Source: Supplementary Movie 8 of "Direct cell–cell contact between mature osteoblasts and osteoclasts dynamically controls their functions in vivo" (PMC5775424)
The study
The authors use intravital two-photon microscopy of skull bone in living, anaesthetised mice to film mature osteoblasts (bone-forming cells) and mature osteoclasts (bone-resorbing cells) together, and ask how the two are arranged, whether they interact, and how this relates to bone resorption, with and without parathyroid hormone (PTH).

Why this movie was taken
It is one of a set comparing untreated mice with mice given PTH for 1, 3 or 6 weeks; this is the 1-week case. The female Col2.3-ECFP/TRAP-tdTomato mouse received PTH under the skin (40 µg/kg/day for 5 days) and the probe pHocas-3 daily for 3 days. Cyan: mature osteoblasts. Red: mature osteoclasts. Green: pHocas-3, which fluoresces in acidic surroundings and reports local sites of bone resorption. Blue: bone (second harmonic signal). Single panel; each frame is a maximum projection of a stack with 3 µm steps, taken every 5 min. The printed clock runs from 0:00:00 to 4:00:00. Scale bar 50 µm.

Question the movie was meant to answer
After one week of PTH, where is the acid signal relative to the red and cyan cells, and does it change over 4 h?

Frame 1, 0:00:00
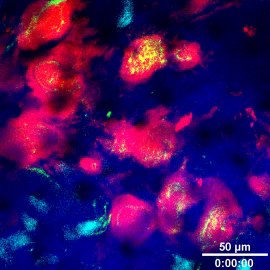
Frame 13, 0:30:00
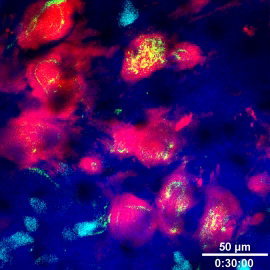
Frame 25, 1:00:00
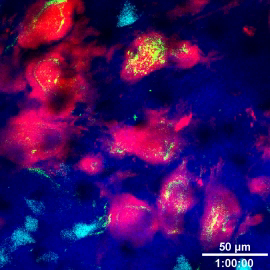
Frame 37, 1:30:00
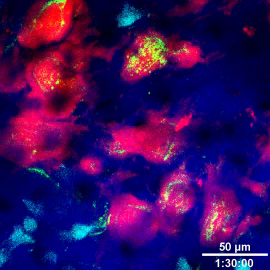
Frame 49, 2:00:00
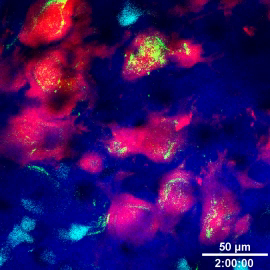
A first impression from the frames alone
An osteoclast narrows at its waist into two acid-bearing lobes that pull in different directions. Seen: the waist falls from about 24-28 µm to about 8-13 µm. The left lobe shifts a few micrometres outward, while the right lobe becomes triangular and extends a pointed process up and away from it. Both lobes keep pHocas-3, mostly near their lower or outer margins. Known from the work cited in the summary: osteoclasts can split in culture and in living mice. Inference: opposite-directed lobes suggest traction-driven fission of a cell still bearing acid in both halves. The visible seam and different TRAP-tdTomato brightness equally allow two abutting cells sliding apart.

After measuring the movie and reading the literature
Two-lobed bone-resorbing body narrows at its middle
Over four hours in a living mouse skull, one red-labelled bone-resorbing body narrows at its middle to about half its starting width while both ends stay acidic, but it never separates, and the film cannot tell one cell from two touching cells.

The test that would decide this, z-slices or a label crossing the waist, cannot be run on a projected film. What follows concerns one body in one mouse, and it did not separate (0 of 1).

In skull bone after one week of parathyroid hormone, a large red osteoclast body near the centre changes from a broad mass into two lobes joined by a neck. The change is real. After correcting for bleaching, the narrowest passage falls from 23-25 to 11-14 µm, and the bone does not drift. Acid signal is present in both lobes at 49 of 49 time points.

Two details of the first description need correcting. The lobe centres separate by 7 µm, nearly all from the right lobe, although the bright left edge advances about 6 µm. The pointed process ends at a bright, nearly stationary body present from the first frame, and the triangle forms mainly because the upper-left margin of the right lobe retracts about 17 µm.

Is one cell dividing? The film cannot say. A red brightness step near the later neck persists with a ratio near 1.4. Since a soluble protein should even out in one cytoplasm, two touching osteoclasts is my best single guess, about 40% (inference). Two checks went against it. The step is no steeper than gradients inside other red bodies, and the neck begins about 10 µm left of the step, reaching it only in the last half hour. One cell reshaping (30%) and early fission (25%) remain open. Traction as a cause is untested.

Two untreated control movies give caution. In Movie 2 an osteoclast gains a second acid zone across a waist about 9-10 µm wide; the old zone goes dark and the body is drawn into the new one without dividing. In Movie 7 a neck closes because one part vanishes while the other grows. So a waist between acid zones need not mean fission and does not require hormone. No completed separation was seen in five other movies, three viewed only as stills.

The paper does not mention splitting. Figure 6b shows this body at time zero as one merged object; Figures 2 and 5 and Supplementary Figures 2 and 3 do not show splitting. A reviewer raised the same doubt about joined osteoclasts in Movie 2. The nearest known result is osteoclast fission in living mice given RANKL (PMC7938889); in culture, bridged compartments carry actin rings (PMC3349023). What would be new, fission with both halves still acidic in vivo, has about a 17% chance.

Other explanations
1. One osteoclast that becomes two-lobed while it reshapes or relocates. About 30%. For: in control Movie 2 (1 of 1 body measured) a second acid zone appears across a waist about 9-10 µm wide, the old zone empties (green 218 to 0 pixels, frames 81 to 117) and the body is drawn into the new zone; the non-diagnostic seam and migrating neck here. Against: here neither acid zone empties and the lobes are still parting at 4:00.
2. One osteoclast in early fission. About 25%. For: progressive necking, both compartments persist; compartments with actin rings joined by a bridge precede fission in culture (PMC3349023); fission occurs in vivo with RANKL, about 10% of cells in the 7-h analysis (PMC7938889). Against: 0 of 1 separated, no thin bridge, waist still about 11-14 µm; fission not detected in untreated mice there, and the effect of PTH is untested.
3. Projection, focus or bleaching artefact. About 5%. Against: lateral drift <=0.1 px, steady blue signal, narrowing after bleach correction. Axial change within a projection is not fully excluded.
Traction as cause is untested: no force or recoil data, and mostly one lobe moves.

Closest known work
Nearest: PMC7938889 (opened): intravital RANKL-stimulated osteoclasts fission into motile daughters, and divide in vitro into two large daughters with a nanotube; none detected untreated. Same: osteoclasts parting in living mouse bone. Differs: completed, tracked with double labels; RANKL, not PTH; no live acid probe in the passages read.
PMC3349023 (opened): cultured osteoclasts form bridged compartments that move apart, break or re-join; compartments on bone have actin rings. Differs: in vitro, thin bridges, no acid readout.
PMC5482982 (opened): osteoclasts on bone slices make successive pits separated by migration or spreading; supports the relocation rival; no fission in the passages read.
PMC6443987, PMC6237210 (abstracts only): same group's acid-probe imaging.
Left as new: only a 4-h record of one PTH-exposed two-lobed body with acid in both lobes while its waist halves; not a demonstrated fission.

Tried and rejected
Drift and bleaching as sole cause: rejected. Seam as proof of two cells: came out against; its gradient lies within the interior range of other red bodies. Neck forming at the seam from the start: came out against. Seam 10-90% width: 6.6, 4.7, 4.8, 3.3 µm at 0:20-1:20 versus 3.4-6.2 µm for the cell's outer edges at 0:20-1:40 (one edge fit failed at 21 µm); similar, but not decisive given the gradient test, and later widths (6-10 µm) are contaminated by the neck. Movie 7 body as a fission control: neck 9.1 to 0 µm, but the upper part vanishes (596 to 4 µm2) as the lower grows (546 to 877 µm2), so withdrawal or loss of focus fits. The lower osteoclast pair in the main movie was viewed only. A check failed on an import.

